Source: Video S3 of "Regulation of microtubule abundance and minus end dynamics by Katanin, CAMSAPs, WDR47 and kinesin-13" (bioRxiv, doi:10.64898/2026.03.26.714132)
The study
The authors rebuild microtubule regulation in vitro from purified proteins, with no cells present. Microtubules grow from GMPCPP-stabilized seeds fixed to a coverslip and are filmed by TIRF microscopy. They test katanin, known as an ATP-dependent microtubule-severing enzyme, with CAMSAPs, which bind microtubule minus ends, and other regulators.

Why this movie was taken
It tests full-length katanin (p60/p80, 250 nM) on microtubules grown with 40 nM CAMSAP3, for comparison with a shortened katanin complex. Yellow is porcine brain tubulin (15 µM; seeds contain a higher labelled fraction than the growth mix), magenta is mCherry-CAMSAP3, which decorates lattice grown from the minus end, and cyan is katanin labelled with Alexa Fluor 647. Overlapping colours can look white. Single panel. Microtubules are already growing at the start; the mix containing katanin is flowed in at 5 min, marked by an on-screen label. One frame every 3 s for 20 min, at 30 °C with ATP. Scale bar 5 µm.

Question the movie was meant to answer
Where does full-length katanin go after it is added, and what, if anything, changes in the microtubules and the CAMSAP3 on them?

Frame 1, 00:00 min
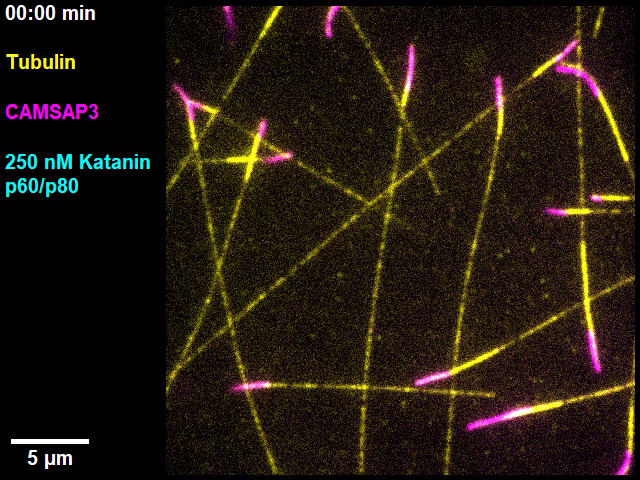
Each microtubule here is growing from both ends of a GMPCPP-stabilized seed, the short tubulin-bright segment fixed to the glass. GTP-tubulin normally adds quickly at the plus end, which alternates between growth and abrupt shrinkage, and more slowly at the minus end. In other work, CAMSAPs recognize growing minus ends, slow them and stay on the new lattice, protecting it from depolymerization. In cells, such stable stretches can serve as sites for new non-centrosomal microtubules.

That polarity is already laid out. CAMSAP3 occupies continuous stretches of roughly 1–4 µm on one side of the seeds, while dimmer, CAMSAP3-free plus-end lattice runs from the other side, often for more than 10 µm. The dimness reflects the lower labelled fraction in the growth mix. Some CAMSAP3-coated ends curve, probably because this lattice is not attached to the glass.

Katanin is absent until 5 min, so this is the baseline. Known katanin p60 hexamers use ATP to pull tubulin out of the lattice, and p80 helps katanin bind CAMSAPs. The test is whether the full-length enzyme concentrates on CAMSAP3 stretches or spreads along all lattice, and whether it then cuts microtubules, strips CAMSAP3 or alters end growth. The long, mostly uninterrupted plus-end lattices will make breaks easy to recognize.

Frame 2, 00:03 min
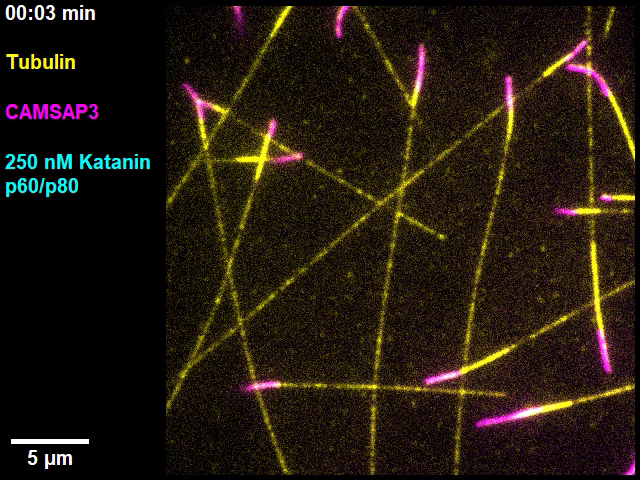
Before katanin, the CAMSAP3 stretches hold steady while two plus-end lattices change abruptly. One loses about 6 µm of visible length, its tip receding to near where it crosses the seed of another microtubule. This could be catastrophe, in which the GTP cap is lost and protofilaments peel apart. But 6 µm in 3 s exceeds 100 µm/min, several times faster than dynamic microtubules usually shorten in vitro, so the distal part more likely swung partly or wholly out of the thin TIRF layer. A return of the same segment would settle it.

Another plus-end segment goes from barely visible to distinct, reaching about 1.5 µm farther. That is also too fast for tubulin addition at 15 µM and probably means the free end settled toward the glass.

Most other lattices match the previous frame once the shared stage shift is discounted. Faded or interrupted plus-end lattice is therefore weak evidence of severing by itself, which qualifies my earlier claim that breaks would be easy to recognize.

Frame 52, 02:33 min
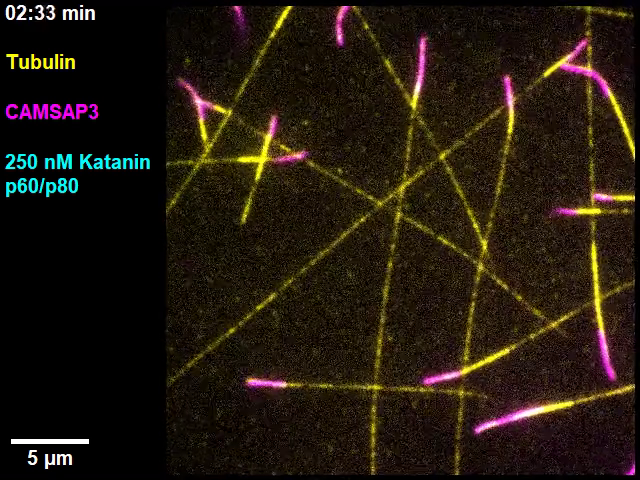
Before katanin, plus ends go through ordinary dynamic instability while CAMSAP3-coated minus ends persist. Two long plus-end lattices undergo catastrophe and shorten at roughly 50–70 µm/min, as expected when protofilaments peel after GTP-cap loss. One loses at least 17 µm between 00:51 and 01:09 and stops at its seed. The other retreats by about 12 µm between 01:33 and 01:51, then has regained about 1.5 µm by 02:33. Its restart could be a rescue or regrowth from the seed.

Meanwhile another plus end advances about 10 µm, near 4 µm/min. Both shortened microtubules keep their seeds and CAMSAP3 stretches, so plus-end loss stops short of the minus-end side. One CAMSAP3 stretch lengthens by about 0.5 µm and others by about 0.2 µm or less, consistent with slow minus-end growth.

The segment that vanished at 00:03 flickers back from 00:06 and is steady by 00:39, too quickly for regrowth, supporting an excursion out of the TIRF layer. Rapid plus-end loss therefore belongs to the katanin-free baseline, whereas loss of a CAMSAP3 stretch after 5 min would be new.

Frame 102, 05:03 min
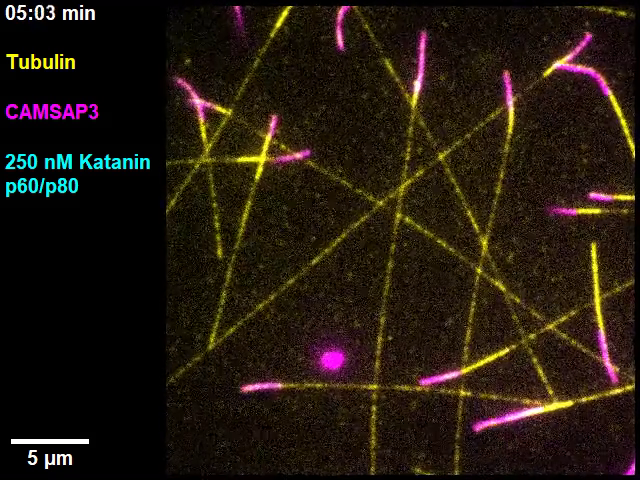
Plus ends still cycle through growth and catastrophe, and katanin has not yet reached the microtubules. At 05:03, the nominal time of addition, no katanin signal rises above background on CAMSAP3 stretches or plus-end lattice and the flow-in label has not appeared, so everything here belongs to the baseline. The plus end that had restarted earlier grows about 8 µm, near 3.3 µm/min. Nearby, another lattice several micrometres long becomes visible at about 04:33, too quickly for tubulin addition, so it probably grew above the TIRF layer before settling. It then extends at about 3 µm/min.

One long plus-end lattice undergoes catastrophe: between 04:03 and 04:12 its tip retreats by about 14 µm back to its seed, near 90 µm/min, while the seed and its CAMSAP3 stretch survive. CAMSAP3-coated minus ends elsewhere barely lengthen, consistent with slow growth there.

A CAMSAP3-bright body drifts in out of focus and settles on the glass by 03:48. It is probably an aggregate or condensate, and it predates katanin.

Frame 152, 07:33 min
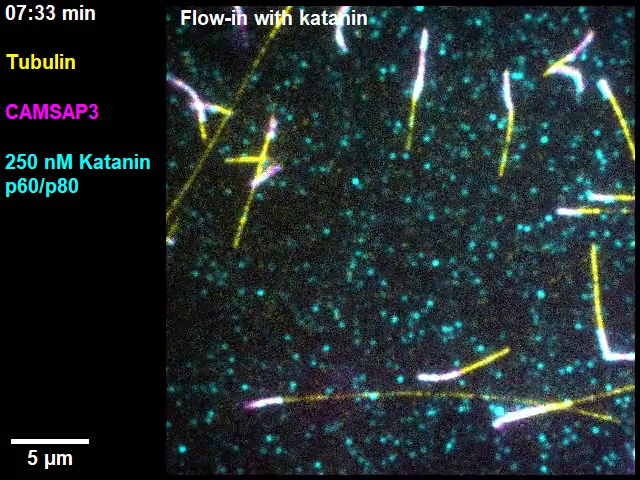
Full-length katanin concentrates on the CAMSAP3 stretches, which then bend and break. Katanin appears from 05:21, speckling the glass, and overlaps CAMSAP3 strongly on most stretches by 06:42, leaving plus-end lattice comparatively bare. It also fills the settled CAMSAP3 body, off any visible microtubule, between 05:21 and 05:45, so CAMSAP3 itself probably recruits it, as expected from direct katanin–CAMSAP3 binding in other work [PMC8490363]. The body leaves the glass at about 07:21. CAMSAP3 is not visibly stripped from the stretches.

One stretch folds to nearly a right angle by 06:51, probably where tubulin extraction made the lattice flexible. A gap opens in another, curved stretch at about 06:57 and is clear by 07:06, leaving a stub on its seed and a separate distal piece, the clearest sign of severing. By 07:21 a third lies across a neighbouring microtubule, off its own seed; it was probably cut near the seed, but the break is not resolved.

Most long plus-end lattices retreat from their tips to their seeds between 05:36 and 06:03 with no visible mid-lattice break, so catastrophe is likelier than severing; whether flow or arriving katanin triggered it is not shown. Several regrow at about 2 µm/min. A katanin spot rides one surviving plus-end lattice from 05:21 without breaking it.

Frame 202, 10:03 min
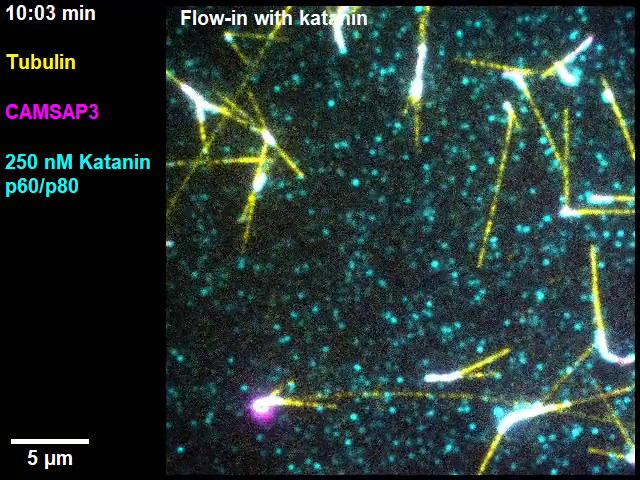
Pieces cut from CAMSAP3 stretches are now growing new microtubules. The first is the stretch that came to rest across its neighbour: lattice extends from one of its ends from about 07:39 at roughly 2–3 µm/min, reaches nearly 4 µm by 08:33 and is gone by 08:39, probably by catastrophe, while the CAMSAP3-coated piece survives. Another stretch breaks between 07:45 and 07:57, leaving a stub on its seed and a piece beside it. From about 08:21 dim lattice extends from the piece's end nearest the stub, about 3 µm/min. That is where severing should expose a plus end, while CAMSAP3 probably protects the old minus end. The parent plus end keeps growing at about 2.2 µm/min.

Similar CAMSAP3-free lattices emerge from many other katanin-rich stretches, often several per site and at different angles, suggesting repeated cuts whose fragments remain held nearby, perhaps by katanin–CAMSAP3 contacts or the glass. Most cuts are not directly resolved, so some lattices could instead be newly nucleated.

Established plus ends still undergo catastrophe: at least two shorten abruptly between 09:12 and 09:39. A CAMSAP3-bright aggregate also lands on one stretch by 09:21, just before lattices appear there, so new lattice at that site is weaker evidence of severing.

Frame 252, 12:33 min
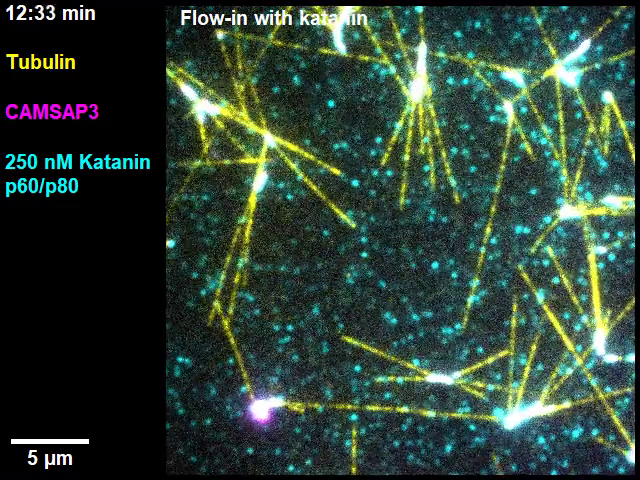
Katanin-rich CAMSAP3 stretches are now working as local sources of many microtubules. One stretch that carried only one or two visible plus-end lattices at 10:03 holds a fan of at least four by 12:33. A traced arm grows at about 2.5 µm/min, ordinary tubulin addition. Others appear already several micrometres long between 11:42 and 12:09, too fast for growth, so they probably splayed from a bundle or settled into the TIRF layer after forming earlier.

Another stretch sends lattices out in opposite directions, as expected if cut, CAMSAP3-stabilized pieces turn but stay tethered. Katanin and CAMSAP3 remain together at these bases. One hooked stretch, continuous at 12:24, appears as a stub and separate piece by 12:33, supporting further severing, although new nucleation cannot be excluded elsewhere.

Some lattices still disappear by catastrophe, but new ends outpace losses. The long lattice that had carried a katanin spot since flow-in is lost between 10:30 and 10:39, retreating from its tip rather than parting at the spots. Another long CAMSAP3-poor lattice persists despite scattered katanin spots, keeping severing biased toward CAMSAP3 stretches.

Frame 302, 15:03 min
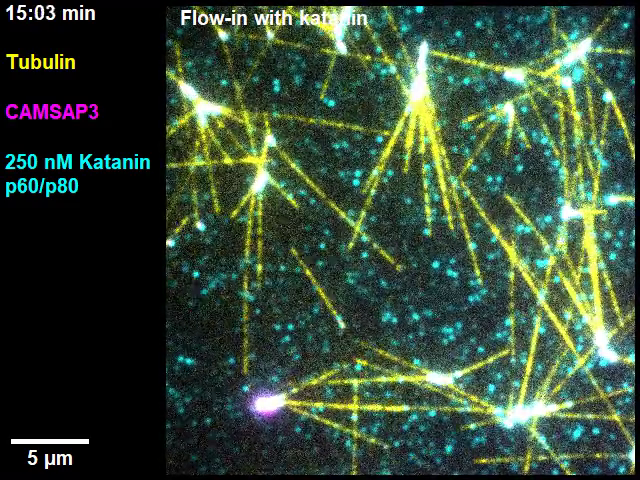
The CAMSAP3–katanin sites keep multiplying microtubule ends faster than catastrophe removes them, so polymer becomes visibly denser. The largest fan gains arms, reaching at least six, while one traced arm grows from about 7.5 to 13 µm at a steady 2 µm/min.

Another site shows why a stable base matters. Its roughly 14 µm lattice disappears between 13:48 and 14:12, probably by catastrophe, but the katanin-rich base survives. A new arm is already out by 13:48, and several short ones radiate by 15:03. The stretch bearing the CAMSAP3 aggregate also sprouts at least three arms, one growing at about 2.4 µm/min; nucleation by concentrated CAMSAP3 remains possible there.

A free microtubule nearly 6 µm long, with a katanin-bright end, appears between 14:39 and 15:03. It grew elsewhere before landing and may be a released severing product. Most new cuts are unresolved, so amplification by severing is still partly inferred.

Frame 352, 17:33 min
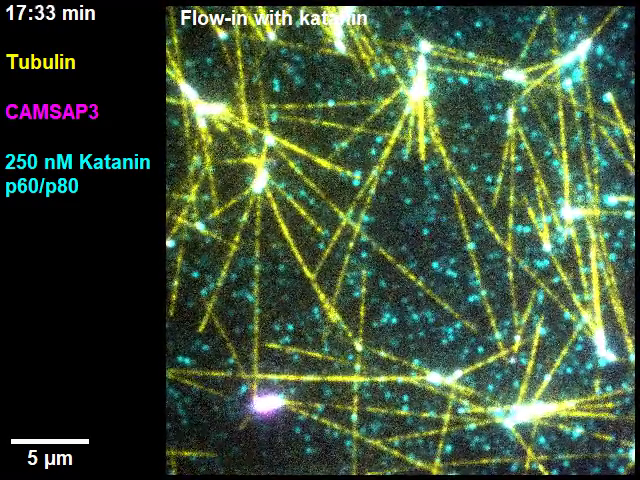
Microtubule output now spreads across sites while individual arms keep turning over. The largest fan loses two central arms: one is gone by about 17:03, and another retreats by at least 8 µm between 17:27 and 17:33, more than 80 µm/min, as in catastrophe. A neighbouring arm meanwhile extends at nearly 2 µm/min, so arms from one base switch independently. The losses spare the CAMSAP3–katanin base, leaving it able to support regrowth. A gap also opens near that base's outer end between 15:27 and 15:39 and is still visible at 17:33, setting off a small katanin-rich piece. This is probably another cut, although bending could contribute.

The site to the fan's left gains several long arms, so polymer now fills formerly sparse ground. Lattice from this site meets the free microtubule's other end by about 15:21, either an overlapping arm or the microtubule's own plus-end growth. The free microtubule's bright end, which appears to carry CAMSAP3 as well as katanin and so is probably a capped minus end, then drifts away from the site, nearly 2 µm in all.

The aggregate-bearing stretch loses some arms while another lengthens. Katanin and CAMSAP3 remain together at the bases.

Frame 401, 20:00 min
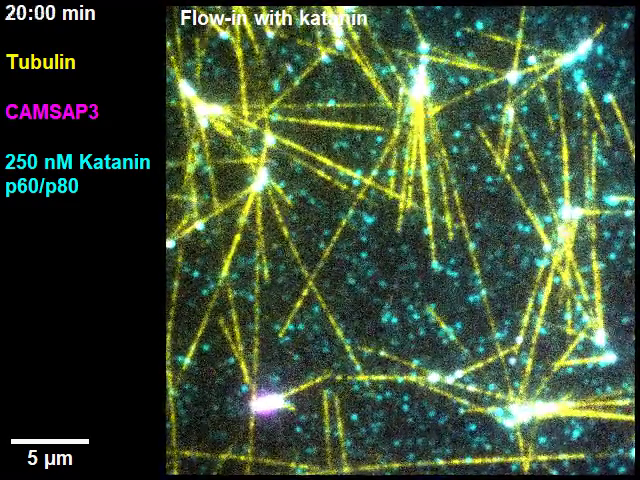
The katanin–CAMSAP3 sites keep acting as stable bases while plus-end lattice turns over around them, and total polymer levels off. One small base right of the largest fan loses both arms between 18:27 and 18:39. The longer arm shortens by at least 11 µm, consistent with catastrophe, but the short CAMSAP3-bearing stretch survives. Lattice regrows from it at about 2.5 µm/min, direct support for repeated growth from one protected base.

The fan itself becomes more compact. A central arm grows about 6.5 µm by 19:36, while several long outer arms disappear, leaving the ground below sparser.

Near the right edge, the stub and piece of the hooked stretch that parted at 12:33 remain side by side, and the gap between them becomes clear again only gradually, by 20:00. They therefore stay held together for minutes after cutting, and this is not a new break.

By the end, full-length katanin remains concentrated on CAMSAP3 stretches without visibly stripping CAMSAP3, and microtubule ends are far more numerous than before its addition. Severing plus regrowth best explains this, but nucleation remains possible.

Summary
GMPCPP seeds grow CAMSAP3-free plus ends that switch between growth and catastrophe, and slow minus ends whose new lattice keeps CAMSAP3. Before katanin, plus ends grew at about 3–4 µm/min and long ones sometimes shrank back to their seeds at roughly 50–90 µm/min, while CAMSAP3 stretches of roughly 1–4 µm persisted (00:00–05:03). After flow-in, most long plus-end lattices retreated from their tips by 06:03; the trigger is not shown. Katanin appeared from 05:21 and overlapped most CAMSAP3 stretches by 06:42. One stretch folded by 06:51 and another visibly split at 06:57–07:06. New lattice grew from a displaced, probably cut piece from 07:39, and from a piece cut by 07:57 from about 08:21. By 10:03 many stretches carried several lattices, and by 15:03 they had become dense fans. Individual arms still underwent catastrophe and regrew from surviving bases, and total polymer levelled off after about 17:30, at more than twice its level before flow-in. The likely logic is that katanin makes new ends where CAMSAP3 prevents the pieces from depolymerizing, so cutting adds microtubules instead of destroying them.

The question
The movie answers where katanin goes clearly: full-length katanin concentrates on CAMSAP3-decorated minus-end lattice, with scattered spots on glass and other lattice (06:42, 10:03, 20:00). It also fills a CAMSAP3 body off any visible microtubule (05:21–05:45), so CAMSAP3 itself probably recruits it. The movie answers what changes only partly. CAMSAP3 stretches bend, break and become bases for many more microtubules (06:57–07:57, then 10:03 against 15:03). A few breaks are resolved, but most new arms appear without a visible cut, so nucleation could contribute. CAMSAP3 remains at the bases without obvious stripping, although strong overlap in the merged channels would hide a modest loss. In the paper's companion movies, 40 nM of the shortened complex with CAMSAP3 gives similar bundled, fan-like amplification, 200 nM destroys the microtubules, and 250 nM full-length katanin with WDR47 leaves polymer nearly flat. Full-length katanin at 250 nM thus behaves like a low dose of the shortened complex. No buffer-only or ATP-free movie was examined, so ATP dependence cannot be judged.

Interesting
1. Many microtubules stay gathered at their site of origin, forming fans (15:03, 20:00), and the two parts of a stretch cut at 12:33 were still side by side at 20:00. Katanin–CAMSAP3 contacts may crosslink cut pieces. The clustering is clear, but its cause is uncertain because glass adhesion could also hold them. Katanin mutants that cannot bind CAMSAP3, or better surface passivation, would test this.

2. Katanin arrived about a minute and a half before the first resolved break. A fold on a different stretch came only seconds before that break, so bending is not shown to be a necessary first step. Severing may need a threshold of katanin or accumulated lattice damage. I am moderately confident in the delay, although small cuts could be missed. Titrating katanin, using an ATPase-dead mutant and adding differently labelled tubulin to reveal lattice repair would test it.

3. Traced plus ends mostly grew at about 2–2.5 µm/min after flow-in, against 3–4 µm/min before. Katanin might slow growth, or rising polymer might deplete tubulin, but slow regrowth began before polymer became dense. The early loss of plus ends is also unexplained: in the WDR47 companion movie, flowing in the same katanin did not cut polymer in the first minute, so flow alone may not be enough. The sample is small, so confidence is low. Kymographs with buffer-only flow and katanin without CAMSAP3 would separate these.

